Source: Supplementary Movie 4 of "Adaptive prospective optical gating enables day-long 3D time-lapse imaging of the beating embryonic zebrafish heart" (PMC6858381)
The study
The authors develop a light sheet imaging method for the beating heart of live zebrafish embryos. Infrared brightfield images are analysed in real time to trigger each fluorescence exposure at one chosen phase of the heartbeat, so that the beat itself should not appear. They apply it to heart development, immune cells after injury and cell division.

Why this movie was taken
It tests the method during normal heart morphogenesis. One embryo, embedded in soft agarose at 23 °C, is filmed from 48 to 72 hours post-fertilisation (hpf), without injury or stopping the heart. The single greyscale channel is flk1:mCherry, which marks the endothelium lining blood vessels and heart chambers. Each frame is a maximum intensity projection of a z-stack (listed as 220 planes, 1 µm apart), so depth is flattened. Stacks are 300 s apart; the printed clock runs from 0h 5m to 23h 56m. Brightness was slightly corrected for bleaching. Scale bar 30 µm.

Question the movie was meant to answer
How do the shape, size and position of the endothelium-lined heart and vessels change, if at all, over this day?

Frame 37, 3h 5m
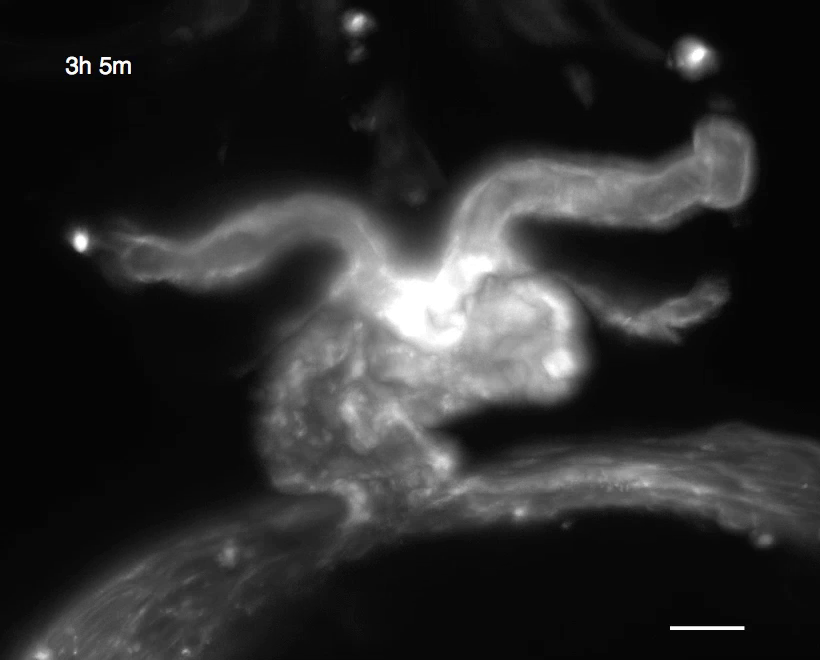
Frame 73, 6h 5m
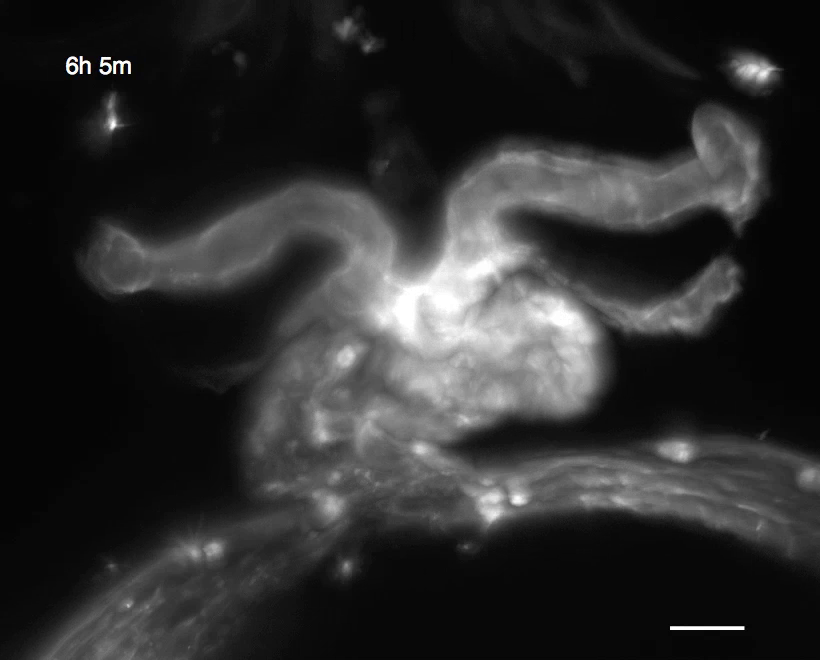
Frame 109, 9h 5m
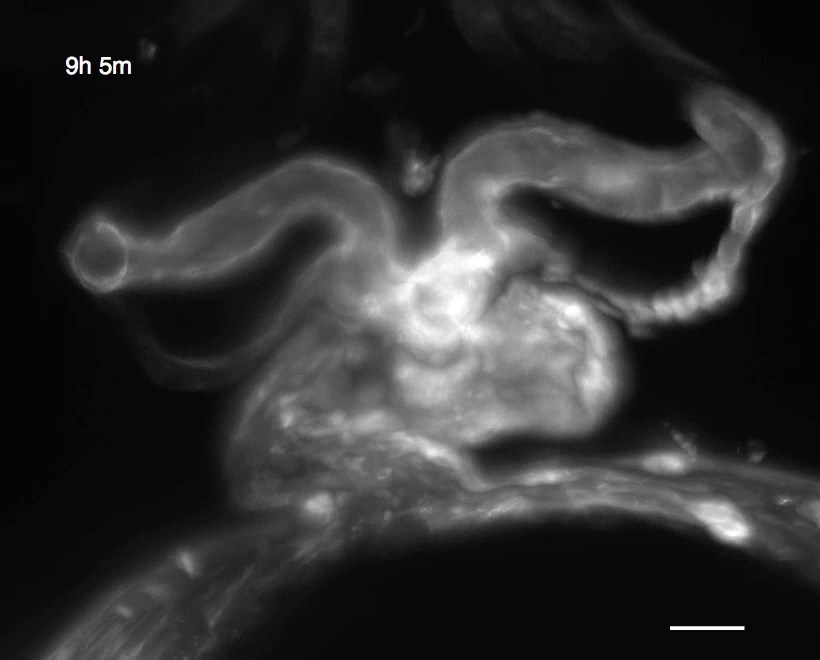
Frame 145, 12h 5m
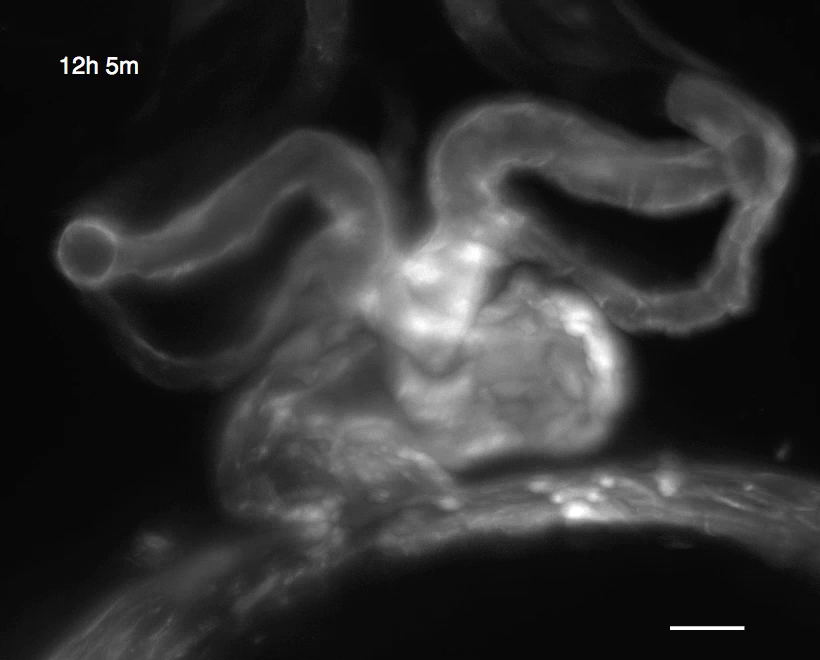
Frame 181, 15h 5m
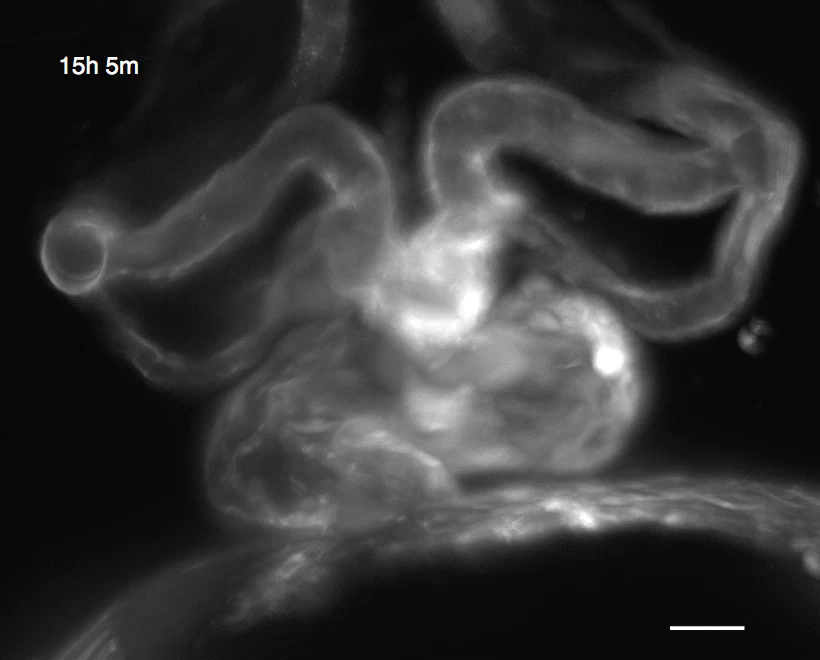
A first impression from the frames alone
Transient ridging of a newly joined vessel may report irregular passage of blood. Seen: after anastomosis the loop shows closely spaced ridges, with comb-like stripes at its root, while the neighbouring arch stays smooth; ridging persists to about 10h and then fades as the tube opens. Known: planes are taken on different beats at one chosen phase, so a wall moving identically each beat should look smooth. Inference: beat-to-beat variation local to this vessel, for example red cells intermittently distending a narrow lumen, could print ridges across planes. Real wall wrinkling during lumen opening is the rival.

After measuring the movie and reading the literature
New heart-side vessel collapses, pleats, then reopens
In one of the two newly joined vessels visible beside this fish embryo's heart, the tube narrows by about a quarter and crumples into evenly spaced pleats that keep their places for about 40 minutes, then abruptly widens again as the pleats fade.

The right-hand loop grows from the outflow side as a plump blind sprout and meets the first arch at about frames 84-94. The first reader saw it become ridged and suggested that irregular passage of blood, sampled on different beats in different planes, had printed the ridges.

What could not be tested comes first. I have projections only: no raw stack, no repeats at one plane, no flow or pressure marker. This is one vessel in one embryo, and the only other loop visible, which is dim, shows no pleats in every second frame from 88 to 156.

The ridges are there. They appear at 106-108, are clearest at 109-117 and drop at 118, slightly later than stated. Five main peaks, six in two frames, lie about 7-8 µm apart. The root is striped at 109-116, with smooth vessel between. Meanwhile the upper arch keeps a flat texture, the loop is not saturated, and drift is below a pixel per frame.

The printed-motion cause does not fit. Ridges redrawn in each stack should correlate at about 0.27 from one stack to the next; the observed mean is 0.85. Stripes swapping places on alternate beats should give negative values; all 10 of 10 pairs are positive. The pattern does change slowly, reaching 0.23 at ten stacks, and unridged frames persist just as well (0.91), so this shows a fixed structure rather than folds as such. A pattern locked to plane number remains possible, especially at the ragged root.

Lumen shape points to folds. Between frames 98 and 106 the loop narrows from 38 to 29 px and its darker centre disappears (centre/peak 0.84 to 0.97); it also brightens and appears to shorten from about 50 to 43 µm by 109. Between 117 and 118 width jumps from 30 to 37 px as ridges fade, with a partial relapse at 121-123. Ridging therefore accompanies narrowing. I put real wall folding, the reader's own rival, at about 0.8 for the loop. Why the tube goes slack is untested: pressure loss through the new neck (about 0.5, given folds) or active contraction. Since each stack samples one cardiac phase, collapse may occur only at that phase.

In the source paper, Fig 3a jumps from 56 to 64 hpf, and the passages and captions I searched do not report it. The nearest paper opened, PMC11564304, describes transient collapse of junctional rings and pressure-driven inflation in trunk vessels. What remains new is one pleated vessel beside the heart that reopened.

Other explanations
1. Red cells or other irregular beat-to-beat motion printed across planes (first reader). For: root block with ragged sides; local to this vessel. Against: redrawn patterns would correlate at about 0.27 between stacks, observed 0.85; root stripes stay within about 2 px. The one clear displaced copy in this region, frame 99, is broad and smooth and lasts one frame; its cause is not established. Likelihood 0.06.
2. Alternate-beat motion printed on alternate planes. For: spacing could fit a shallow z slope. Against: swaps would make correlations negative (-0.15 to -0.64 in the control); 0 of 10 pairs in the loop do so. A pattern locked to plane number is not excluded without the stack. Likelihood 0.08.
3. Active constriction and shortening. Also gives real folds. For: gradual onset from the distal half at 102-105. Against: abrupt widening at 118 suits refilling, though the relapse at 121-123 suits neither cleanly. About 0.35 given folds; the remaining 0.15 other causes.
4. Cell borders, nuclei or blebs. For: persistence alone would fit, and sparse landmarks exist before and after. Against: regular set appears and fades with lumen shape within an hour. Likelihood 0.06.
5. Bleaching, saturation, drift, display scaling: not supported by the controls.

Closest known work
Nearest opened: PMC11564304 (passages), zebrafish trunk (DLAV) anastomosis: immature junctional rings collapse transiently before stable luminal pockets, and blood pressure inflates contorted junctions. Same: transient collapse, then opening as vessels join. New here: regular pleating of an already distended tube beside the heart, which then reopens (one vessel).
PMC8380458 (passages): wild-type lumens continuous within 30 min; perfused vessels can collapse in rasip1 mutants. No folds in the passages read.
PMC4401649 (passages): lumen collapse in pruning, ending in loss of the branch; here the vessel reopens.
PMC7291788 (review passages): pressure-driven lumen opening at anastomosis, inverse blebbing.
PMC8977097 (passages): a minority (13%) of DLAV connections that later regressed in svep1 mutants were transiently lumenised.
PMC11841990 (passages): hydrostatic pressure in tip-cell migration.
PMC7847271, PMC5338034 (search openings only): arch artery formation, not opened. Searches 13, 18, 19, 27, 33, 34 found no pleated reopening vessel, in open-access titles and abstracts only.

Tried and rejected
Ridge s.d. as a time marker: similar values at frames 84-92. Threshold width: too blunt; replaced by half-maximum width and centre/peak ratio. Persistence as proof of folds: unridged frames persist equally, so it is used only against redrawn or swapped printing. Single-frame ghost detector: dominated by moving cells and bulk motion; frame 99 judged by eye. Fluorescence conservation: not valid on a maximum projection. Width of opposite loop by a single cut: jumps between wall and whole tube (6 to 20 px), unusable. First plots failed on image format.

